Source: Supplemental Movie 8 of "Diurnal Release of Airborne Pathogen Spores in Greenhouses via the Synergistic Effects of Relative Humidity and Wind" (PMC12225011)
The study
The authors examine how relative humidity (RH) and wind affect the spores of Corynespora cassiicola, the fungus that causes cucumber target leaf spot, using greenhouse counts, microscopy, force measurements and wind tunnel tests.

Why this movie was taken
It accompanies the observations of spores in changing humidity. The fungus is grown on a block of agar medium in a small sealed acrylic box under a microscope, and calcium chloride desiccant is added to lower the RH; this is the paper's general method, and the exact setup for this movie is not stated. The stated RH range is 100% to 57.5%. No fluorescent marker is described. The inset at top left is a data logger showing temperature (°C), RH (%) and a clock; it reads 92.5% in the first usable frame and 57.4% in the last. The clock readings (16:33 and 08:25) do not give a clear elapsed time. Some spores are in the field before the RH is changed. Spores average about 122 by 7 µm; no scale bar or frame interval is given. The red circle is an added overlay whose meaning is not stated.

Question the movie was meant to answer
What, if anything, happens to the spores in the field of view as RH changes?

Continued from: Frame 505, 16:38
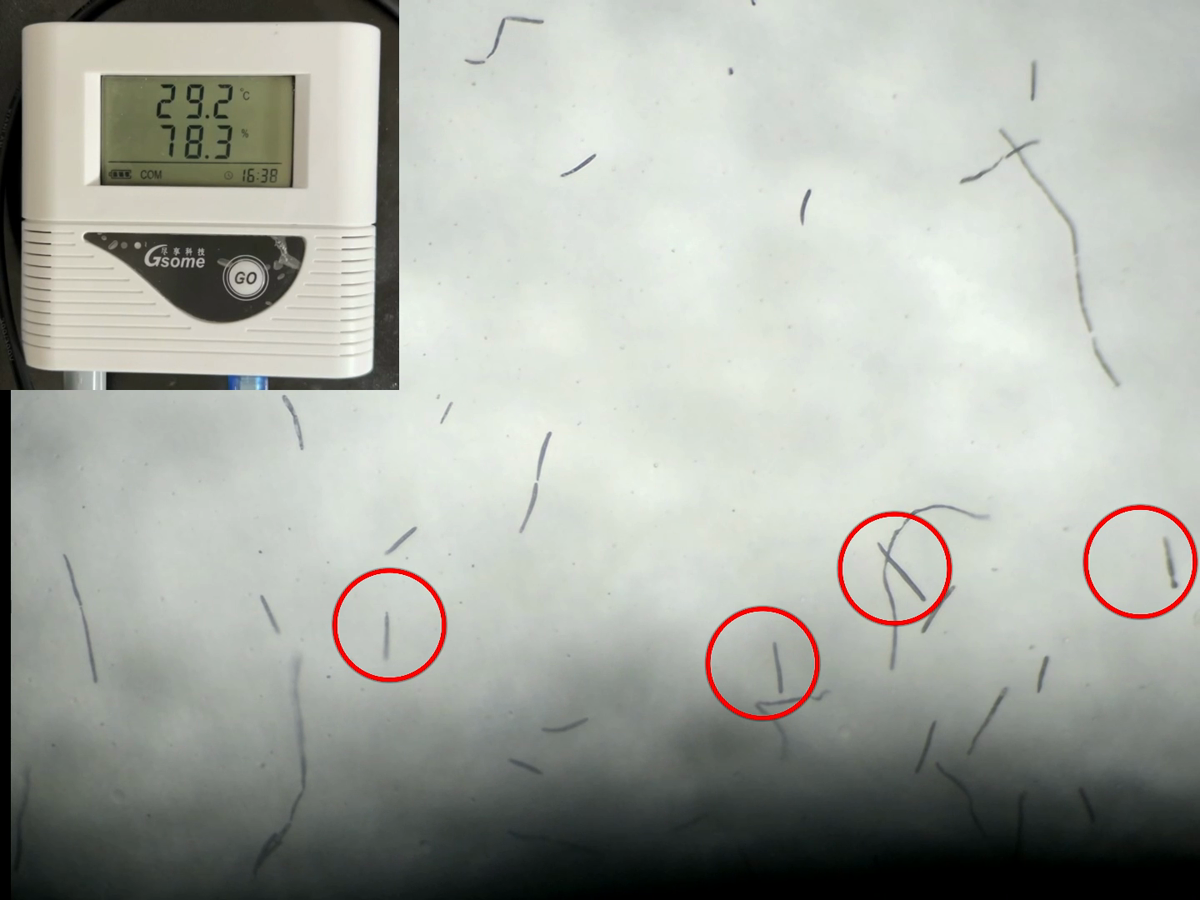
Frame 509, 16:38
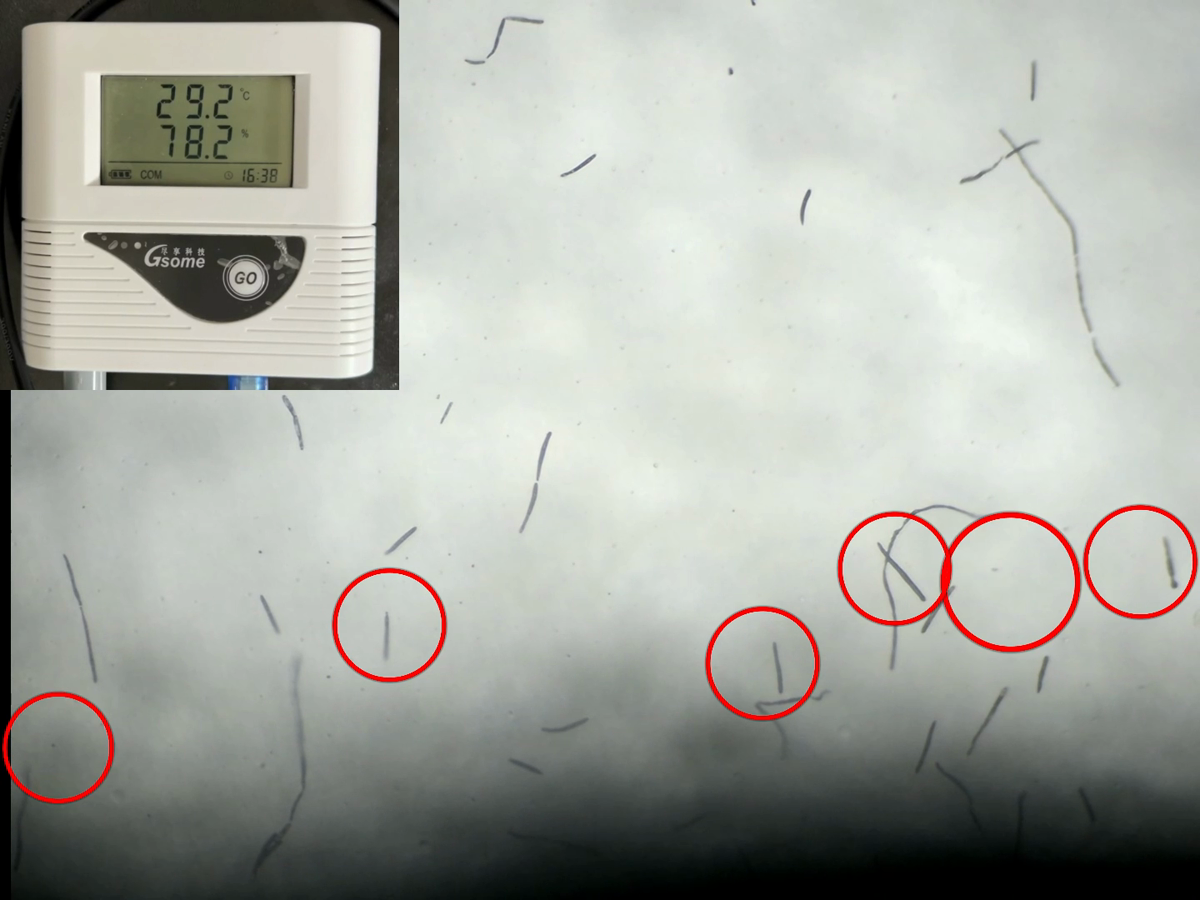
The colony still delivers no new conidium to this field, and little could be expected: RH falls only from 78.3% to 78.2%, at a steady 29.2 °C within the same clock minute. The four landed conidia keep their places and angles, and neither the settled rods nor the filament by the colony visibly bend, shrink or lift.

Two circles have been added, one beside the hook and one near the far end of the colony edge, but neither encloses a newly landed conidium. The speck in the latter was already there and is far too small to be one. Earlier circles also appeared before their conidia, so these probably mark landings to come, but they aren't evidence of release yet. If conidia do arrive there, some scars must have held through a fall of more than 14 humidity points, which would suggest that attachment strength varies among conidia or that they dry at different rates.

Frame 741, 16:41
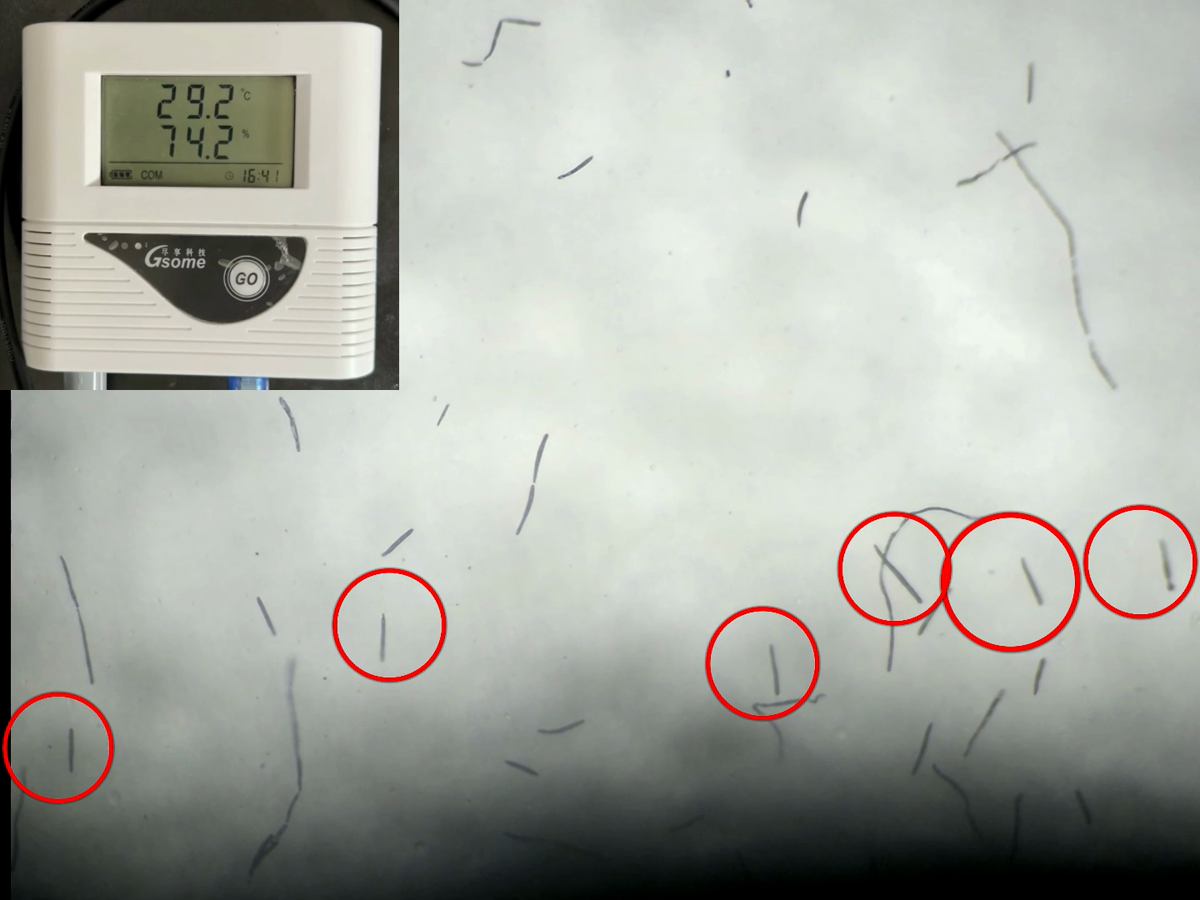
The colony is probably still shedding conidia well into the drying: two more come to rest between 78.2% and 77.3% RH, one beside the hook and one near the far end of the colony edge. Both appear whole and then keep their places, making six arrivals, and they fill the two circles that were empty. At least some scars therefore probably held until this late, although a conidium freed earlier could have drifted before settling.

Their near-coincidence, far apart along the colony, suggests a shared trigger such as a small air movement acting on scars already weakened by drying, but chance could also pair them. All six lie in the half of the field nearer the colony, which supports it as the source and suggests short flights.

No further conidium lands as RH falls to 74.2% at a steady 29.2 °C. Settled conidia neither lift off nor visibly shrivel, so release still comes in bursts rather than tracking RH smoothly.

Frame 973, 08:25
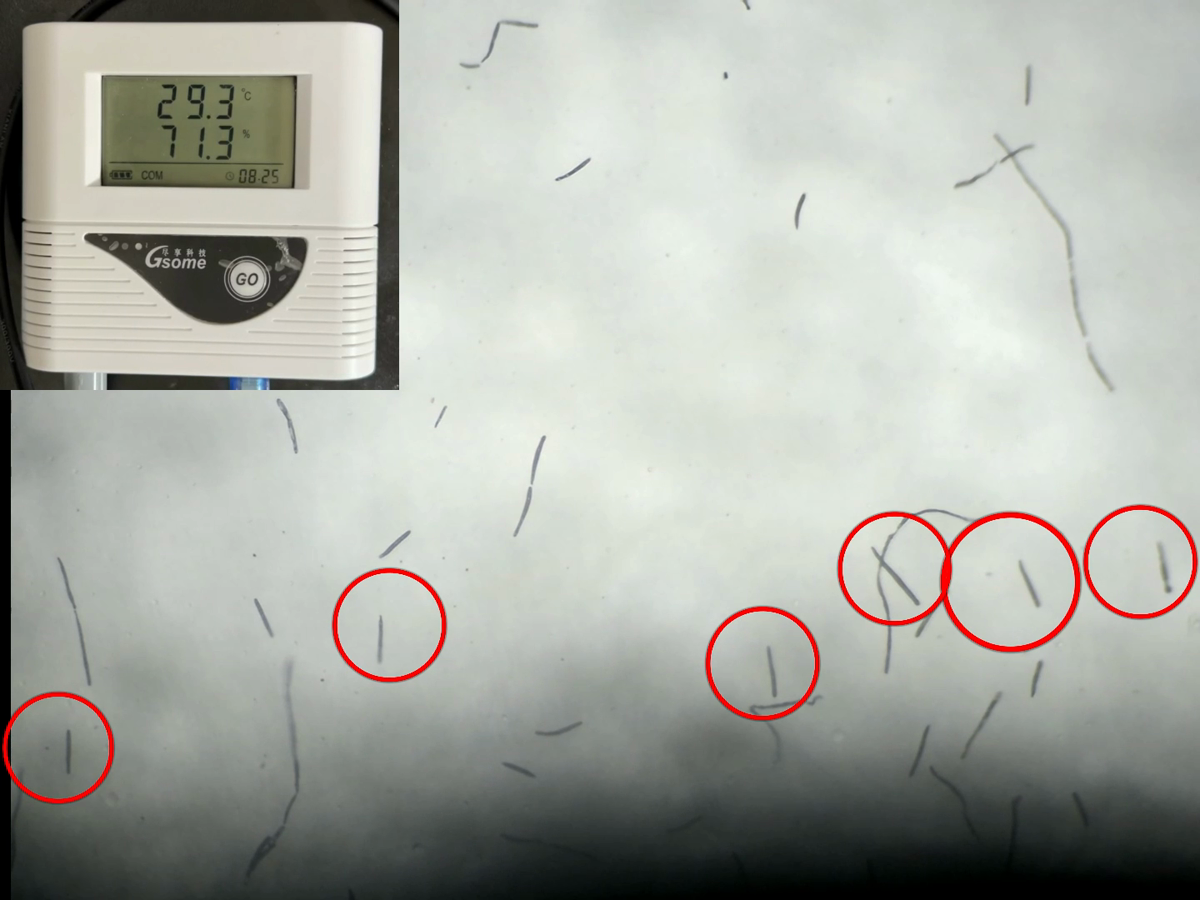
The colony delivers no new conidium to this field while its air dries by another three points, from 74.2% to 71.3% RH, near 29.2 °C. The fall is smooth, so drying continues at a steady pace while arrivals do not. The conidia with weak scars may already be gone, or those remaining may need a puff of air as well as dry walls. Conidia could also be leaving the colony and settling out of view, so a quiet field doesn't prove that release has stopped.

The dark colony margin keeps drawing back from the settled rods, as it has since early in the drying, by roughly a tenth of a conidium length here. An agar block shrinking as it loses water would do this, though a slow change in lighting at the margin could contribute. Dim rods that grow clearer along it are being uncovered, so they are not counted as arrivals.

All six arrivals keep their places and angles, and the older rods and the hook hold their shape, apart from a slight shared drift. The last two landed in air already below about 78% RH, where thick water films are unlikely, yet they hold as firmly as the rest. That supports dry contact forces, probably van der Waals or electrostatic, as enough to keep a landed conidium down in still air.

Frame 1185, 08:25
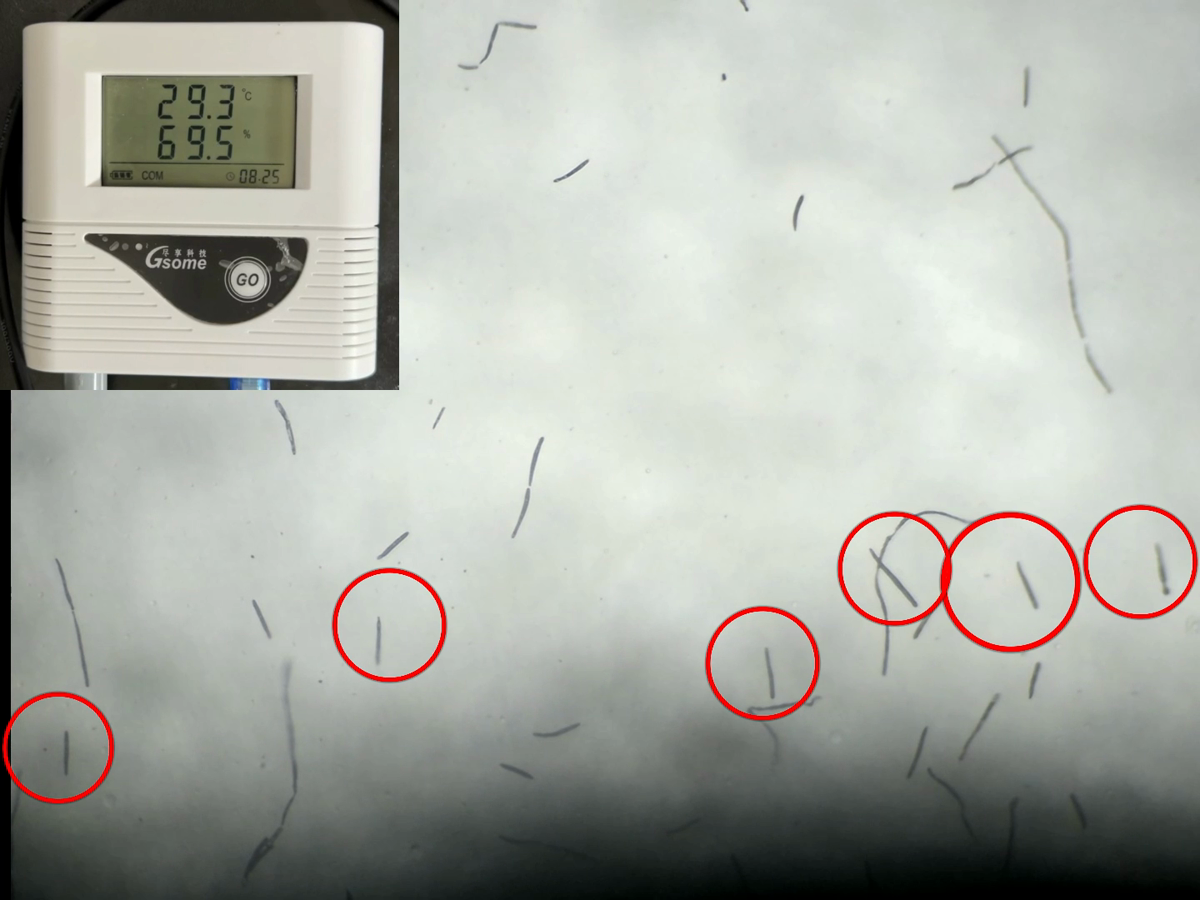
The colony again delivers no conidium to this field, although RH slips from 71.3% to 69.5% between about 16:43 and 16:45. Temperature stays at 29.2 to 29.3 °C, so the air is still losing water vapour, but the fall slows toward the end. The agar block is probably evaporating water nearly as fast as the desiccant takes it up. If so, moist air may linger around the conidiophore bases while the exposed conidia dry, and the logger need not report the humidity at the scars. With drying this gentle, little new strain may build there, which could help explain the lull; a shortage of weakly attached conidia would look the same.

All six arrivals and the older rods keep their positions relative to one another, apart from the slight shared drift, and none visibly bends, shrivels or lifts. Drying to below 70% RH has therefore not relaunched any settled conidium in view.

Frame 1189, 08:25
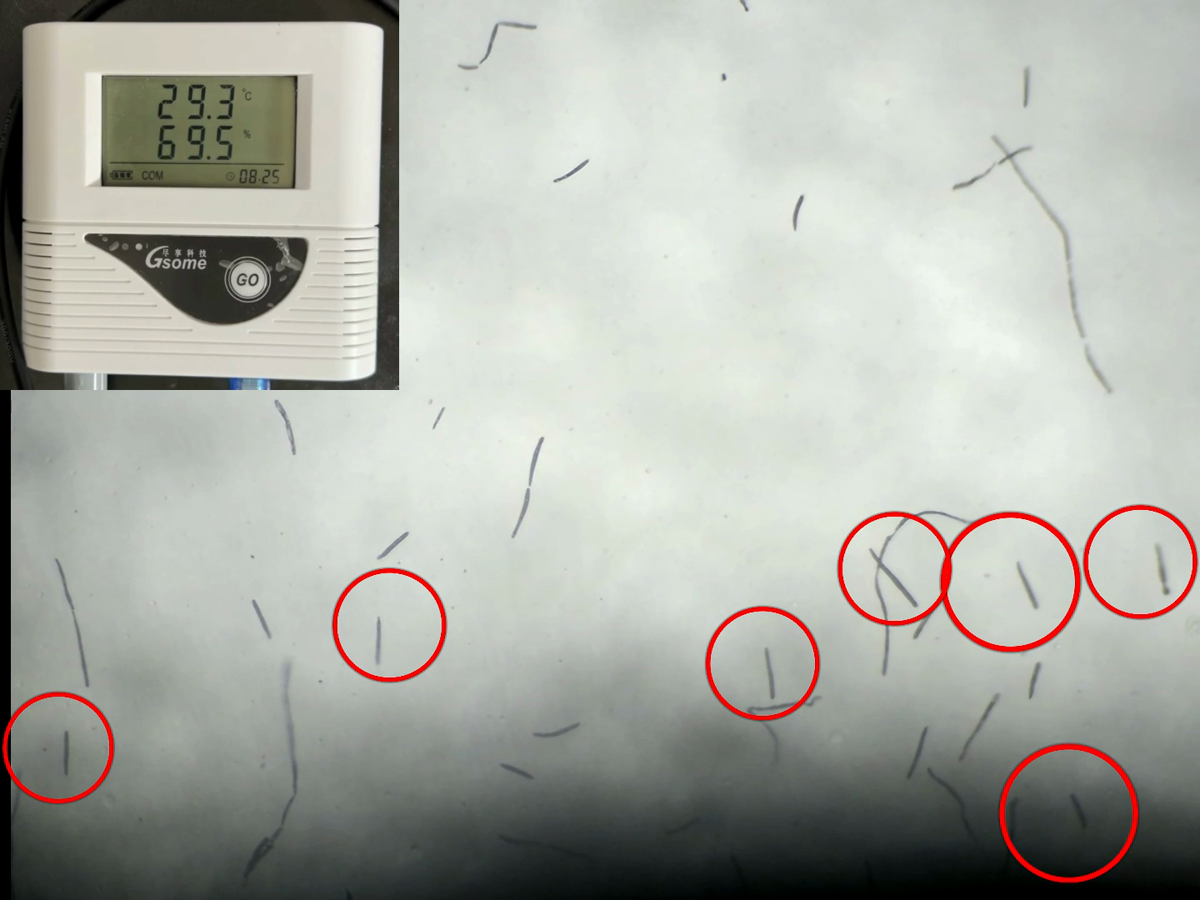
The colony delivers no new conidium to this field, and its air barely changes: RH stays at 69.5% and temperature at 29.3 °C, so almost no further water loss has been asked of the conidiophores. The six arrivals and the older rods hold their places and angles, and the hook keeps its shape.

A seventh circle now lies against the colony edge, but the rod and blurred filament inside it were already there, so it isn't evidence of release. As earlier circles preceded landings, it may mark one to come. An arrival there would mean that some scar held until RH fell below about 70%, and that a conidium can settle almost beside the colony, as expected if still air carries it only a short way.

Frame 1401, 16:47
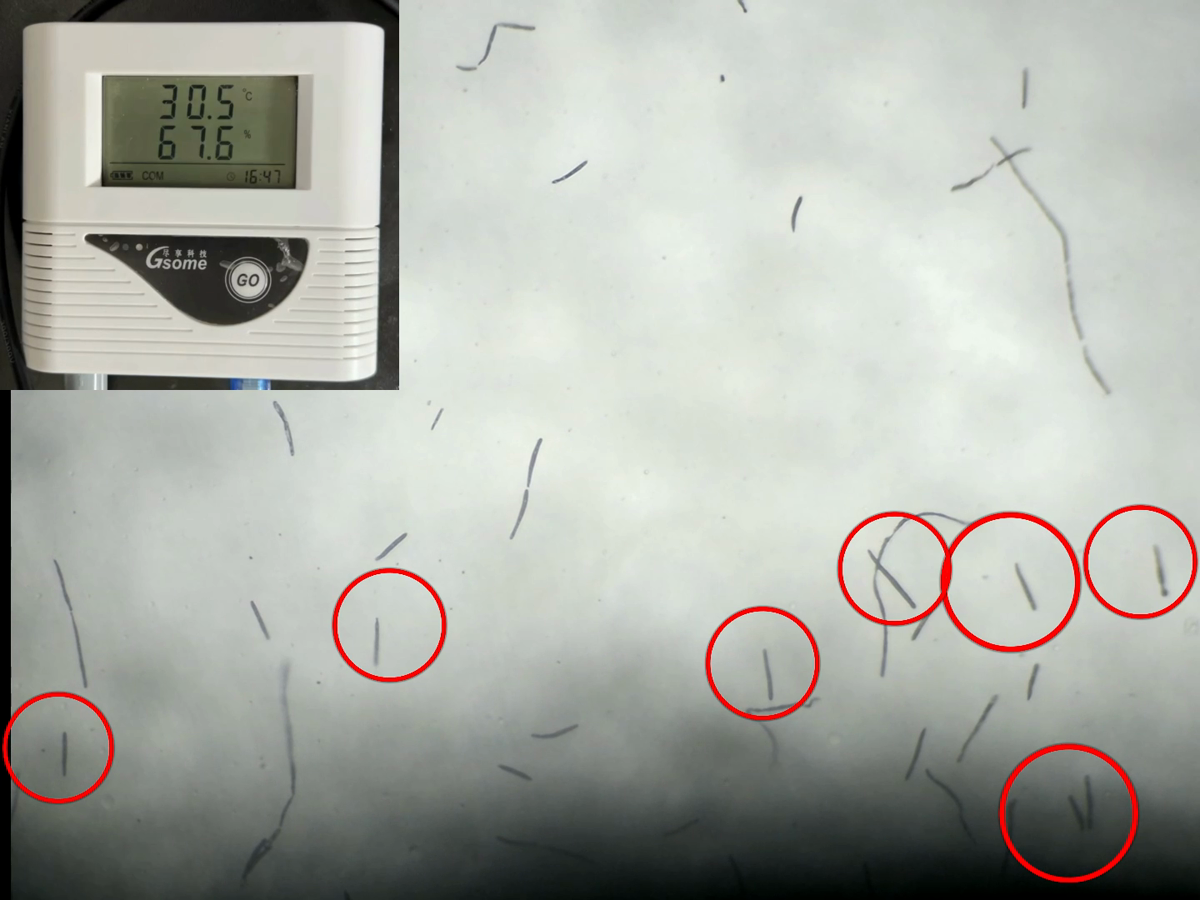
The colony probably sheds another conidium, the seventh arrival, which comes to rest beside the older rod at the colony edge at 69.2% RH. It appears whole, then keeps its place and angle. Some scars therefore probably hold until RH is below 70%, and this one failed during very slow drying, which weakens my idea that gentle drying explained the lull. Slow, accumulated water loss in the conidiophore, or a chance air movement, could have finished a weakened junction.

Six of the seven arrivals lie within about 25° of pointing straight away from the colony. They may keep the direction in which their conidiophores held them, or be aligned by airflow or charge, though seven is few.

Afterwards RH slips to 68.8%, rises to 69.3% as the air begins to warm, then falls to 67.6% while temperature climbs from 29.3 to 30.5 °C. If the logger is accurate, the air gains a little vapour, so warming, not water removal, explains this last fall. Shadows cross the logger around these changes, so handling of the box probably let in warmer air or warmed the wet agar. No further conidium lands, and none lifts off.

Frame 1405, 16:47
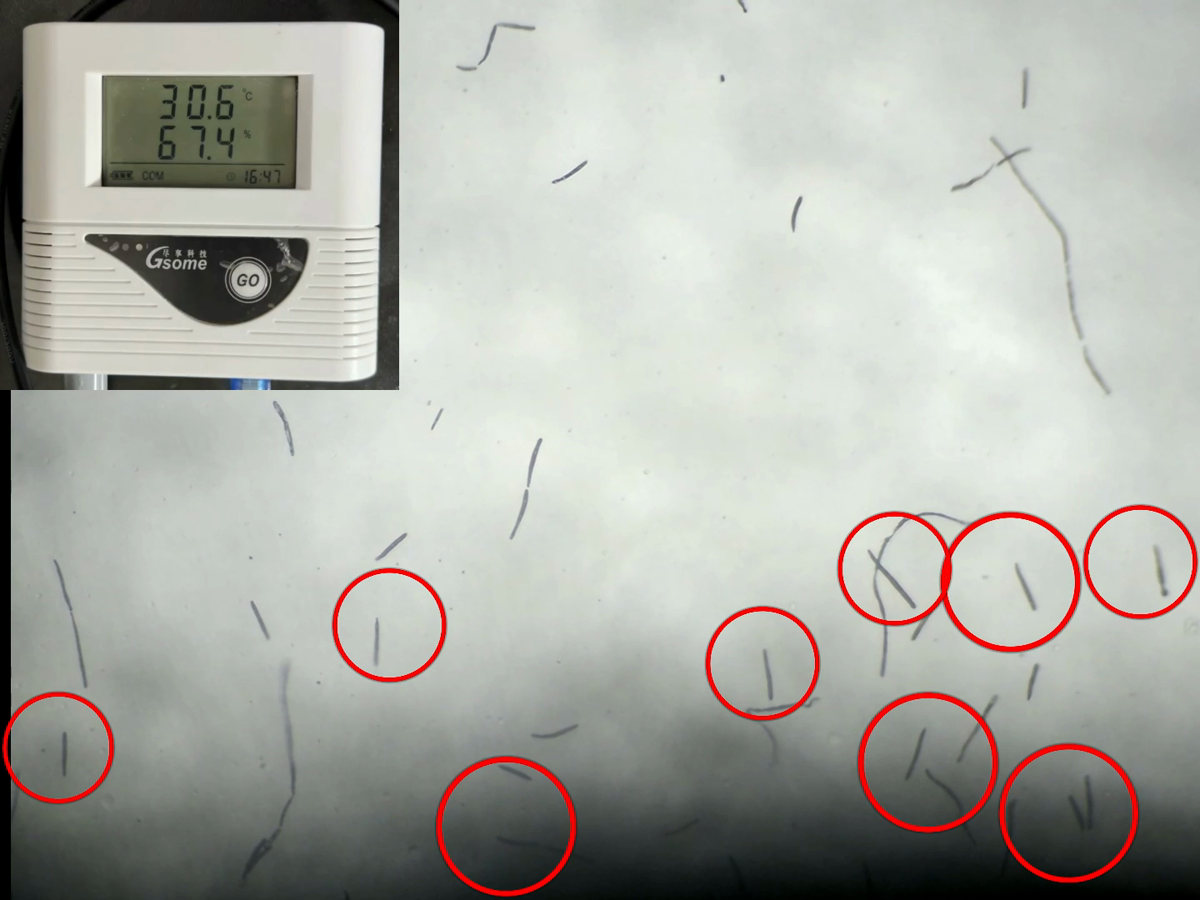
The colony delivers no new conidium to this field, and its air hardly changes: RH slips from 67.6% to 67.4% as temperature rises from 30.5 to 30.6 °C. That much warming would by itself lower RH by about 0.4 points, so this fall again needs no net removal of water vapour. Warmer air at lower RH still draws water from exposed walls a little harder, but too briefly here to expect a response.

All seven arrivals and the older rods keep their places and angles, and the hook holds its shape. Two circles have been added near the colony edge, but the rods and curved filaments inside them were already there, so they don't yet show release. If they mark landings to come, as earlier circles did, some conidia are still in supply below 67.4% RH, and the present quiet would be another gap between bursts rather than exhaustion.

